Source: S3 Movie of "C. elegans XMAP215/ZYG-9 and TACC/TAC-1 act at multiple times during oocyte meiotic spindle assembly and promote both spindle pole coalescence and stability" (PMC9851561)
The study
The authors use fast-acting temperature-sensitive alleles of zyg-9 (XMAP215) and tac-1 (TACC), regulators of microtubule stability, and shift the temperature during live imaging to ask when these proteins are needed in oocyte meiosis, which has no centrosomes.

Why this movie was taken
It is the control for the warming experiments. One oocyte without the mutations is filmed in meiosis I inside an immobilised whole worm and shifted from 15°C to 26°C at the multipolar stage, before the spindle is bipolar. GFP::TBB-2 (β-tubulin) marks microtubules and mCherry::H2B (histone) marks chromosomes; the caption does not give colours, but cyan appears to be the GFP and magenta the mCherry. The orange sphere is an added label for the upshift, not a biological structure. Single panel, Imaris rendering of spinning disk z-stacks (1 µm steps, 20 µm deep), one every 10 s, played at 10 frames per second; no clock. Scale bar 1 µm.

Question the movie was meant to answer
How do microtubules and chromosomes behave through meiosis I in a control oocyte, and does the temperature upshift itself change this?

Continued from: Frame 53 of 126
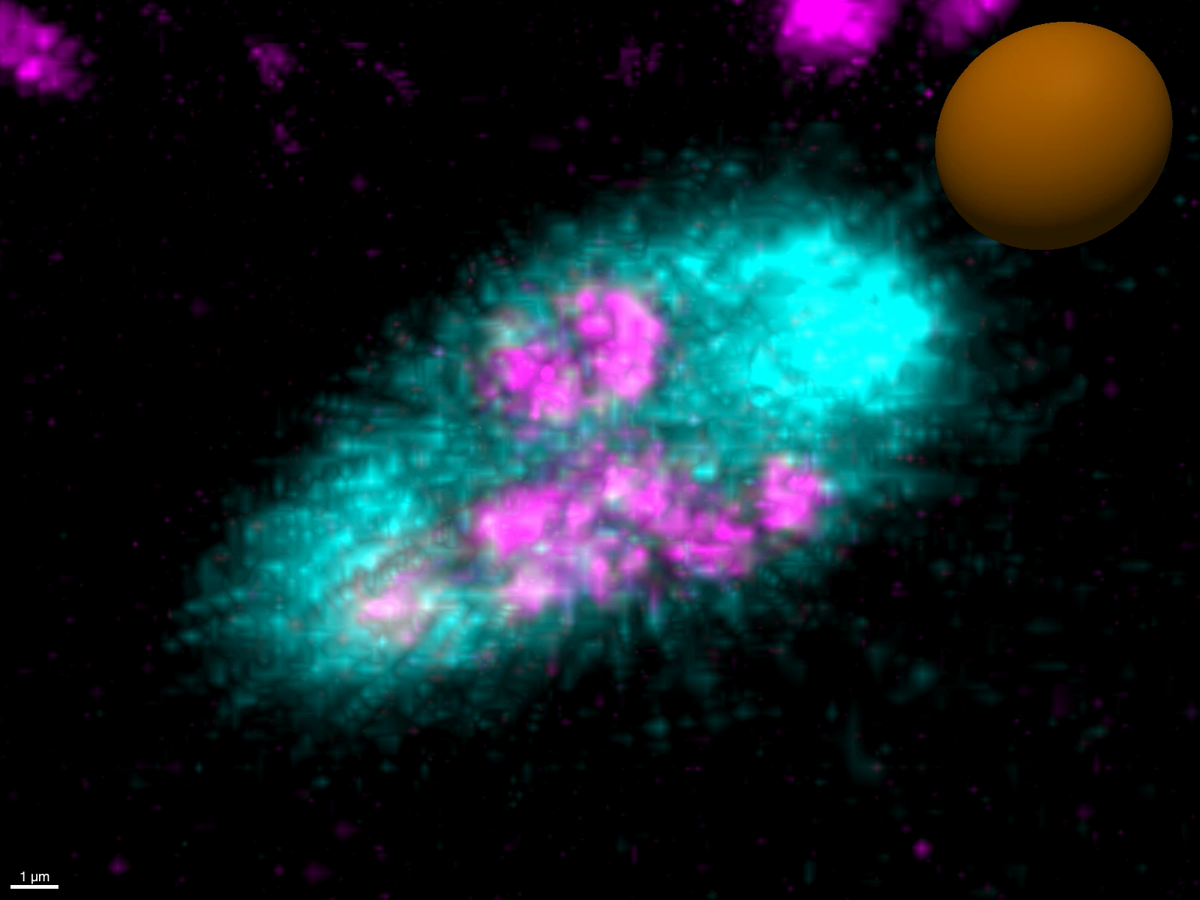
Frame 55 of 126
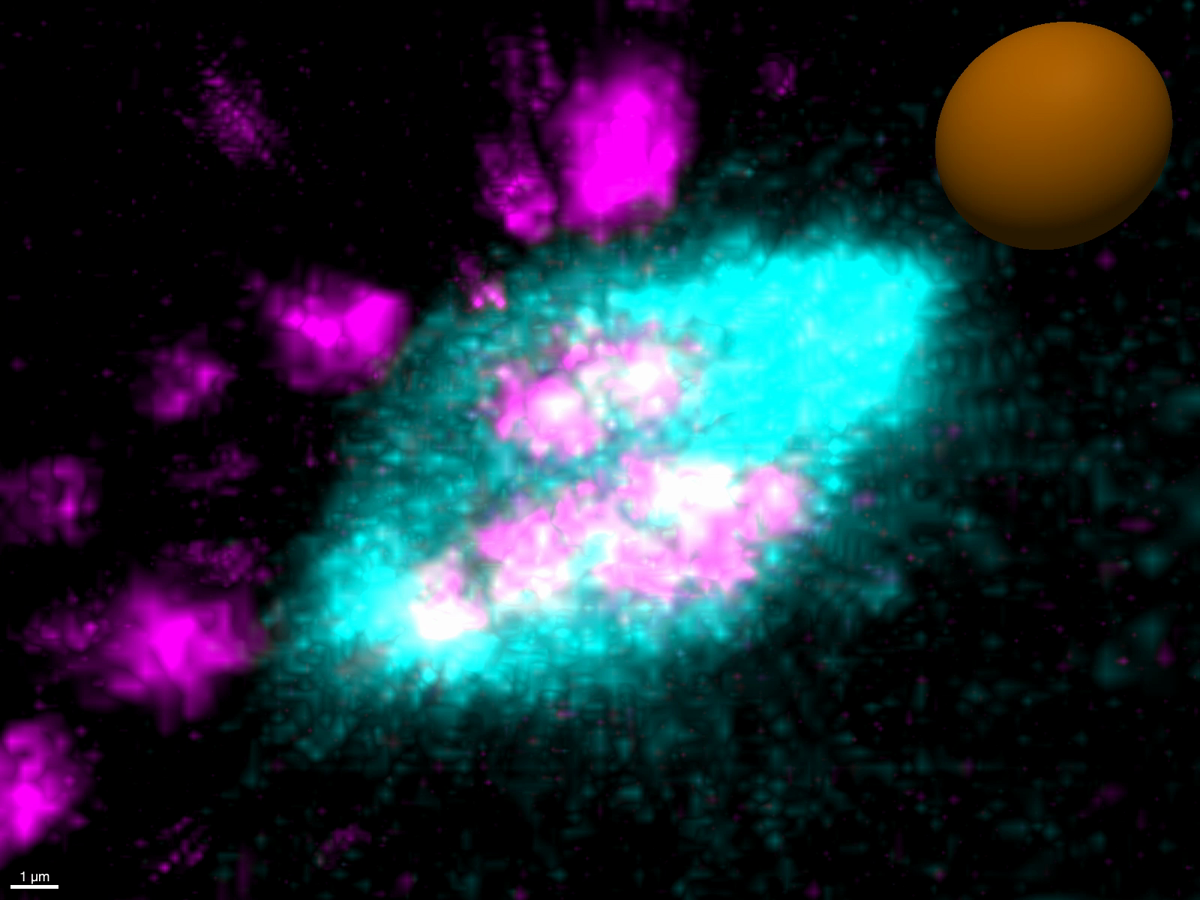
The oocyte is probably being ovulated into the spermatheca while its spindle stays bipolar. Over 20 s, several compact mCherry::H2B bodies appear along one flank of the spindle and shift by microns relative to it. One abuts the stronger pole at 10 s and has left that spot by 20 s, so it is not tethered to the spindle. Their number and mobility suggest sperm nuclei outside the oocyte, with somatic nuclei the alternative. Ovulation normally follows envelope breakdown by several minutes, and it would also explain the recent displacements.

The spindle looks slightly shorter at 10 s but returns to about 17 µm, so this is not shortening. GFP::TBB-2 then brightens sharply at both poles, but the bivalents brighten too. A move to a shallower depth fits better than a burst of microtubule assembly.

The bivalents keep their pair-and-row layout. The lagging mass lies nearer the row, possibly congressing, though tilt could bring them together.

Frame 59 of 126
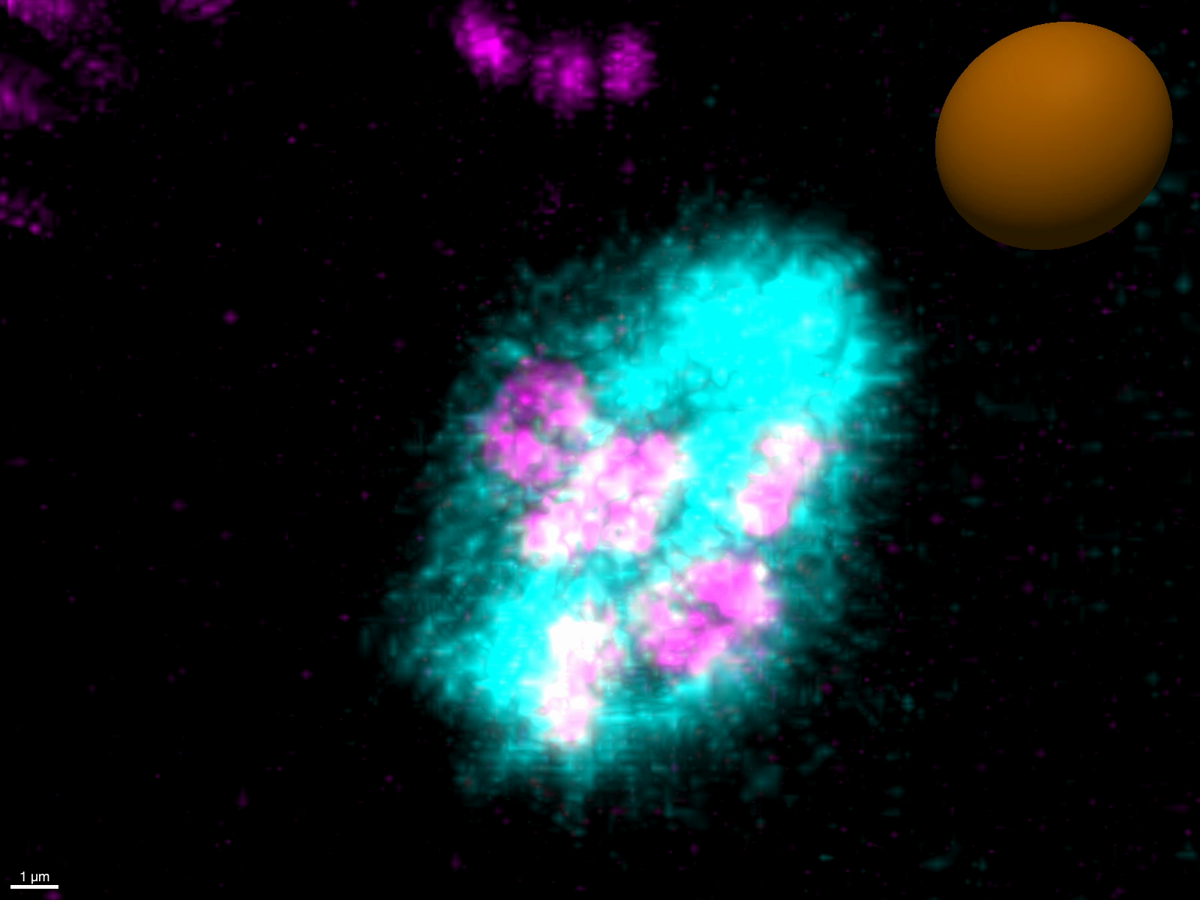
The oocyte is still being carried past its surroundings, probably completing ovulation, while its spindle stays bipolar and turns. The outside mCherry::H2B bodies, which first lined one flank, sweep away over 40 s until only a few small ones remain at a distance. This fits sperm nuclei displaced as the oocyte moves through the spermatheca, although somatic nuclei remain possible.

The spindle axis turns progressively by roughly 25°, and its length falls from about 17 to 14 µm. The pair-and-row chromosome layout breaks up at the same time, so tilt toward the viewer could explain much of this. I would not yet call it preanaphase shortening.

The new view separates at least five chromatin masses; the central one may hold two of the six bivalents. They are scattered, not on a plate, so the earlier row was partly overlap. One still sits in the tubulin near the weaker pole, weakening my suggestion that it was congressing. GFP::TBB-2 still marks both ends more than five minutes into labelled warming.

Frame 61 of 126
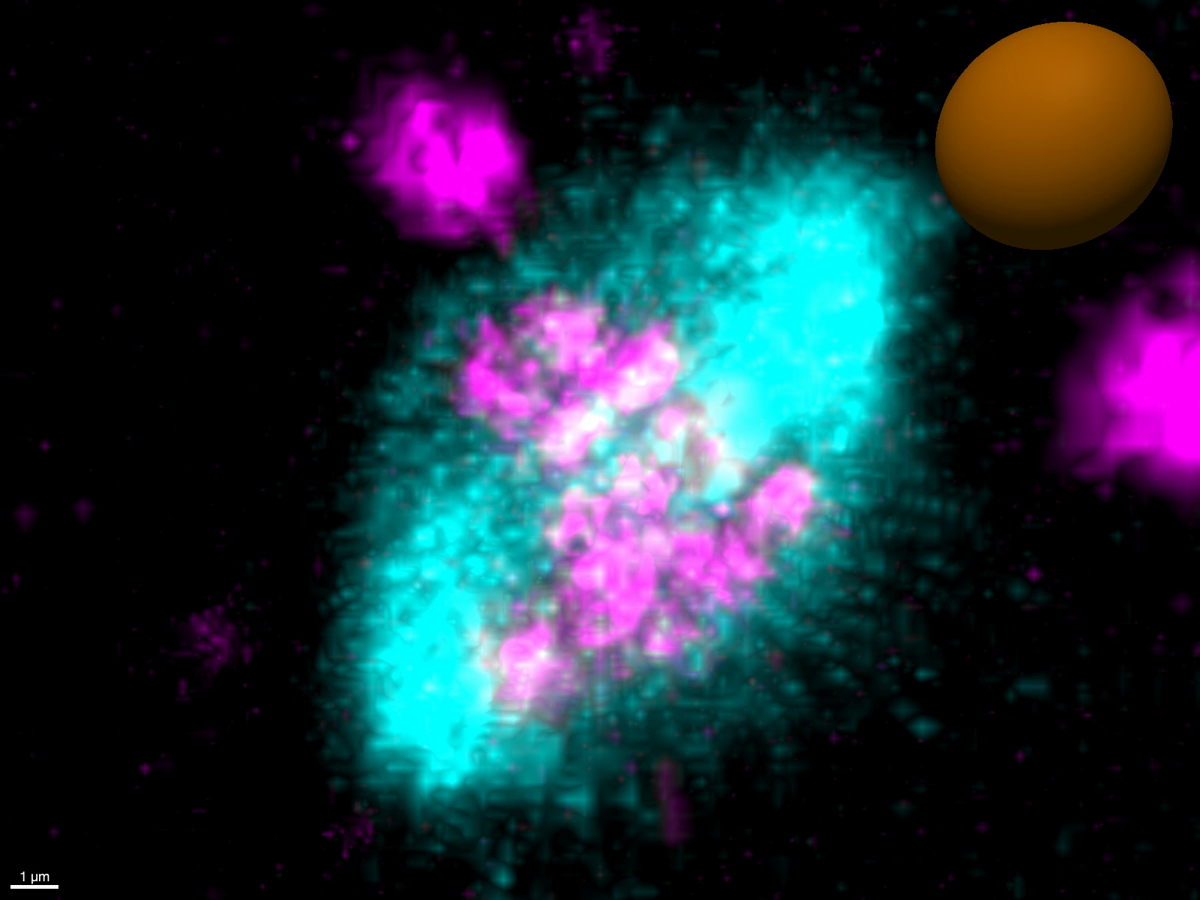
The oocyte keeps its bipolar spindle while still moving past its surroundings, and the apparent shortening has reversed, which argues against preanaphase shortening. Over 20 s the spindle's visible length returns from about 14 to 17 µm. Its width and the chromatin grow too, by roughly 15%, so about half of the recovery probably comes from the spindle lying at a different depth and the rest from lost tilt. GFP::TBB-2 at the weaker pole is spread out at 10 s, then appears as a compact patch at 20 s. Reorientation could produce this as readily as pole focusing.

The row of chromatin reappears along one flank at 10 s, then gives way to two irregular mCherry::H2B groups, with a mass still beside the weaker pole. The groups are separated mainly across the spindle axis, so this is not homolog segregation. Bivalents may be nearing the midzone, but overlap prevents a count or a claim of alignment.

A bright histone body roughly 3 µm wide abuts the weaker pole at 10 s and is gone by 20 s, when two others lie elsewhere. This supports relative motion, probably ovulation, but their size makes somatic nuclei as plausible as sperm. After over five minutes of labelled warming, bipolarity persists.

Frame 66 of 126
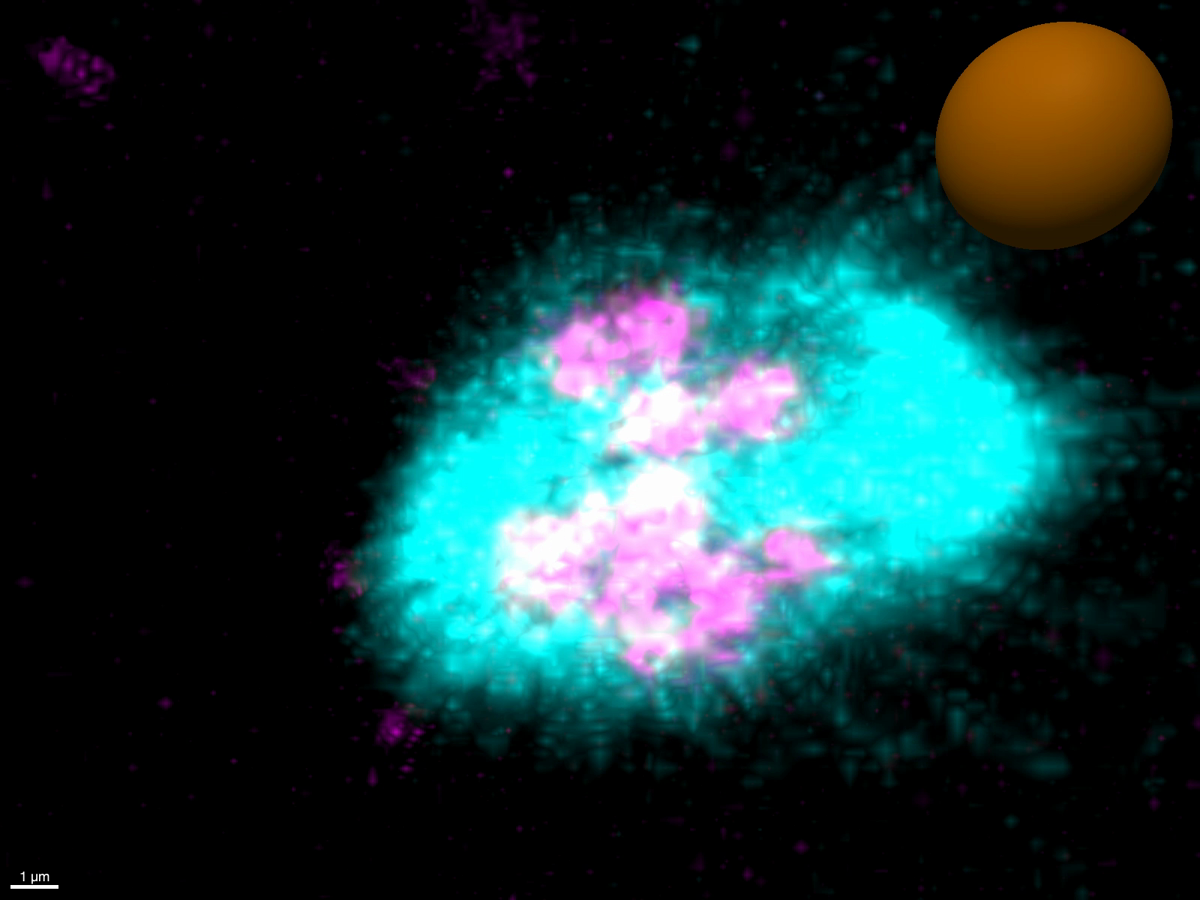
The oocyte's bipolar spindle swings through roughly 35° over 50 s, and its bivalents now lie more across the new axis. The outside histone bodies clear from its vicinity within the first 20 s, but the turn continues. The oocyte is probably still rolling or settling after being carried past them. Cortical rotation before anaphase is less likely, since no sustained shortening precedes the turn. Visible length drops to about 12 µm at 10 s, but the width and the chromatin shrink by nearly the same proportion and all three then recover, as a brief change in depth would produce.

mCherry::H2B separates at first into two groups flanking the axis, then masses bridge the gap, forming a loose band across the midzone. The mass near the weaker pole now borders the larger group. This could be congression, but the changing view could also bring it there, and the band is not yet a plate.

GFP::TBB-2 becomes brighter and broader at both ends and overlaps the central chromatin. Microtubules may be accumulating, or the spindle may be nearer the objective. Over six minutes into labelled warming, bipolarity holds.

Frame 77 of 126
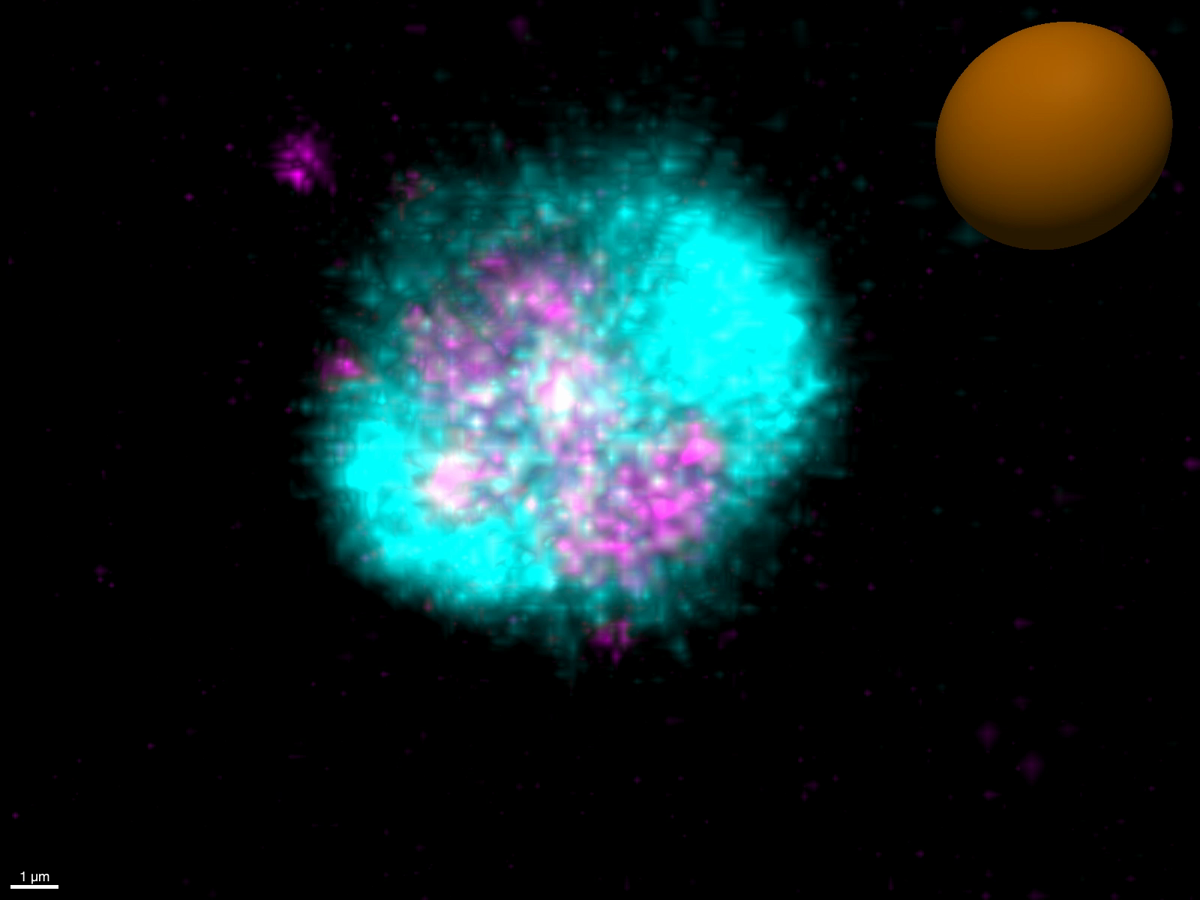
The oocyte's spindle becomes more compact and stays bipolar, possibly an early sign of preanaphase shortening. Its visible length falls from about 15 to 12 µm within 20 s, then remains near 11-12 µm for the next 90 s, whereas earlier dips reversed within about 20 s. The persistence favours real shortening, but the abrupt onset, rounder outline and continuing turn of the axis mean tilt could still produce it.

The bivalents remain in a loose band across the axis, with separate masses resolved for about 50 s before the mCherry::H2B becomes dim and grainy. Movement deeper into the tissue probably explains that better than decondensation. One mass still lies beside the weaker pole, so alignment remains incomplete. The two larger groups are separated across the axis, so homologs have not visibly segregated.

GFP::TBB-2 gathers again at the weaker pole over the last 40 s while the dominant pole narrows. This could be pole focusing or a levelling of the spindle. Over eight minutes into labelled warming, bipolarity holds.

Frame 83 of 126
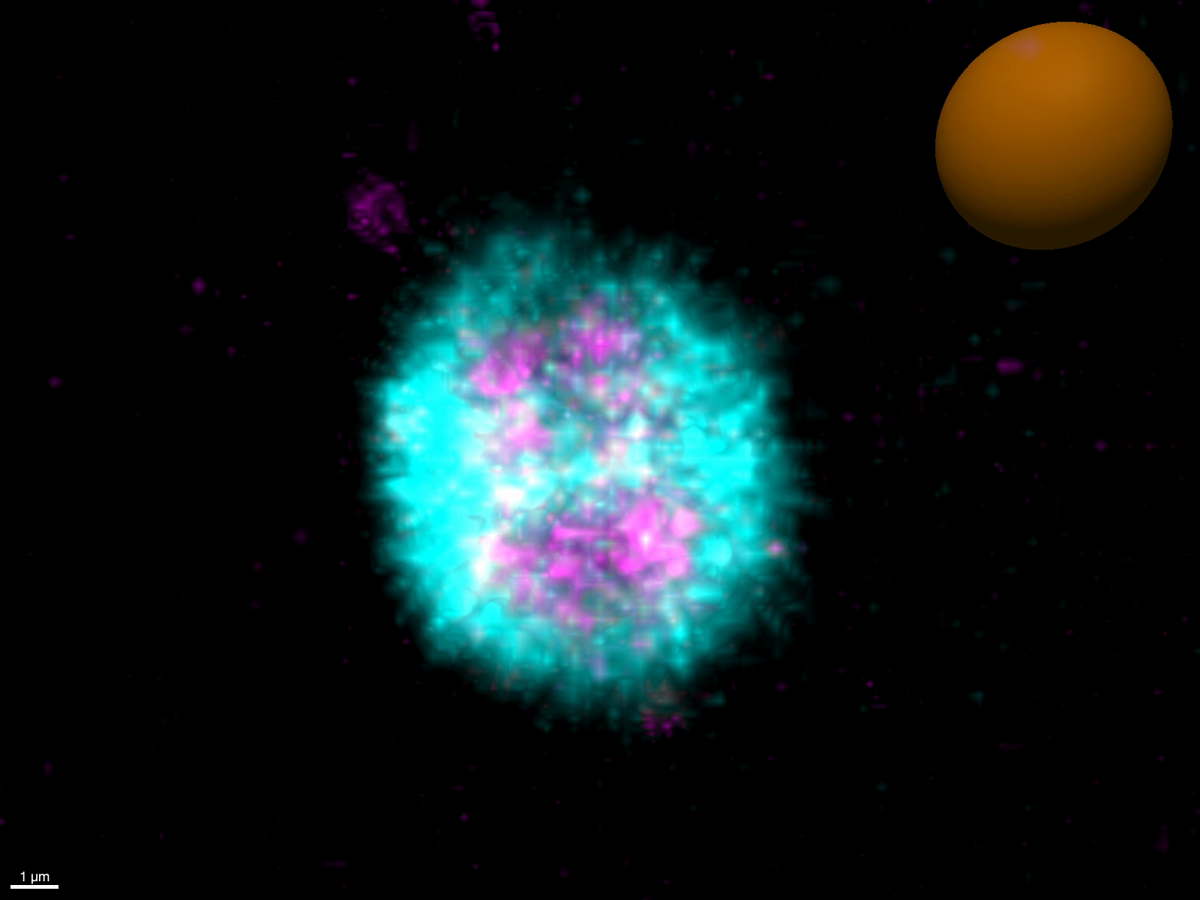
The oocyte's spindle is probably entering preanaphase shortening. After fluctuating around 10-12 µm, its pole-to-pole length falls to about 9 µm over the last 20-30 s, making it slightly shorter than it is wide. GFP::TBB-2 still forms two separate ends with chromatin between them, which argues against a nearly end-on view, though partial tilt remains possible.

The spindle axis also turns by roughly 30°, mostly in those final 20-30 s. Two small histone bodies beside the spindle barely change their relative orientation, so the spindle may be turning within its surroundings. This could begin cortical rotation, but the cortex is unlabelled and the bodies may lie outside the oocyte.

The bivalents form two groups spread across the midzone, with microtubules between them. Because that gap does not separate the groups toward opposite poles, it is not homolog segregation. The formerly weaker pole now matches or exceeds the other, and the mass beside it is no longer distinct. Bipolarity persists after about nine minutes of labelled warming.

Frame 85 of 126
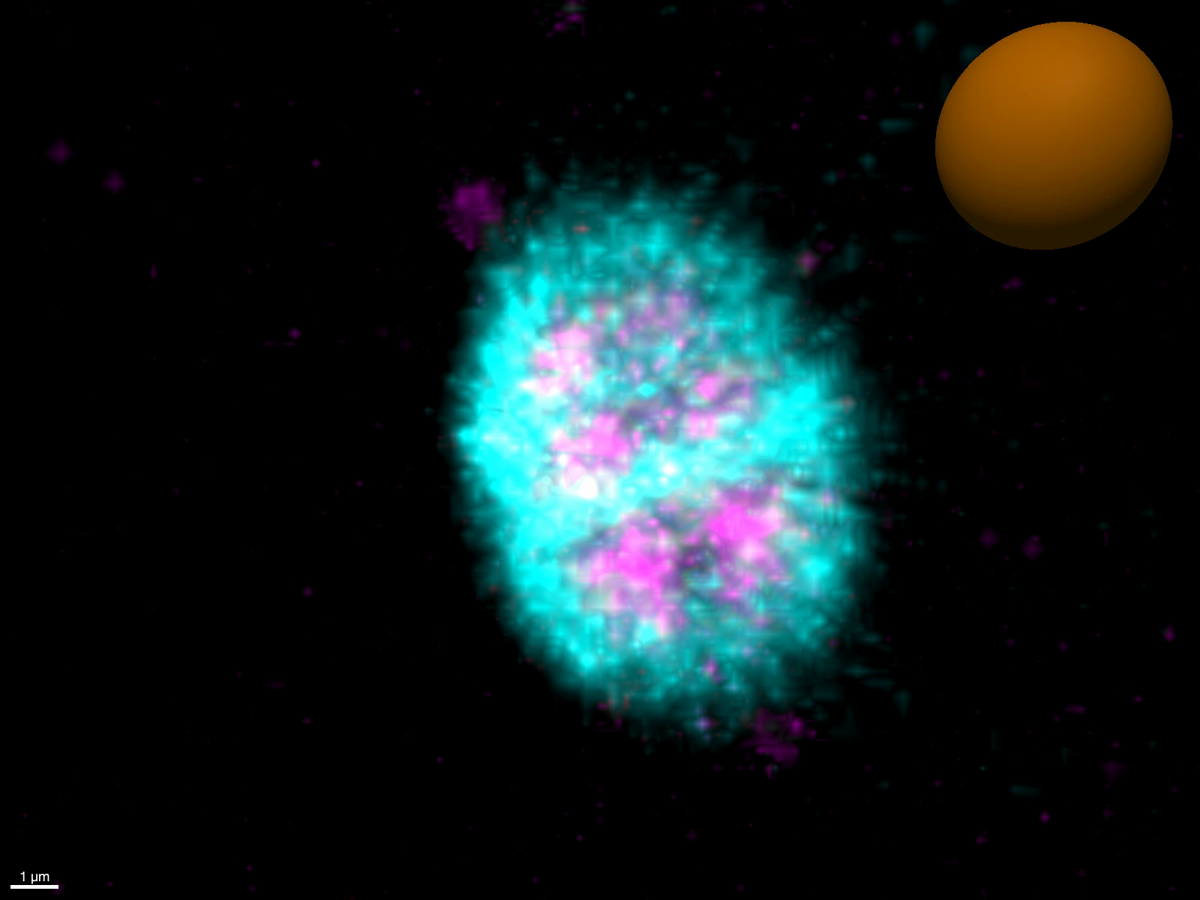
The oocyte is holding its bivalents across the middle of a short spindle with their two homologs facing opposite poles, and has not visibly begun anaphase. In the more compact chromatin group, the mCherry::H2B mass resolves within 10 s into two lobes, one toward each pole, and by 20 s a darker gap lies between them, with their centres about 2 µm apart. The other group shows a fainter ladder of paired masses. This gap divides chromatin along the spindle axis, as bi-orientation requires, but an intact bivalent also has two lobes. The lobe spacing has not grown over these 20 s, allowing for a slight change in apparent size shared with the outside histone bodies. The gap is therefore better explained by bivalents turning side-on or being stretched than by homologs parting; other work found kinetochore-dependent stretching before anaphase I in these oocytes (PMC10329006).

The chromatin is now about 5 µm deep along the axis and 6-7 µm across, close to a broad plate seen edge-on, so congression is largely complete. GFP::TBB-2 forms a strong pole-to-pole band between the two groups, consistent with bundles lining chromosome-occupied channels. The spindle stays short, about 7-9 µm, supporting my reading of preanaphase shortening. It and the outside bodies shift about 2 µm together, so that displacement is probably movement of the oocyte or worm. Nearly ten minutes into labelled warming, meiosis is still progressing.

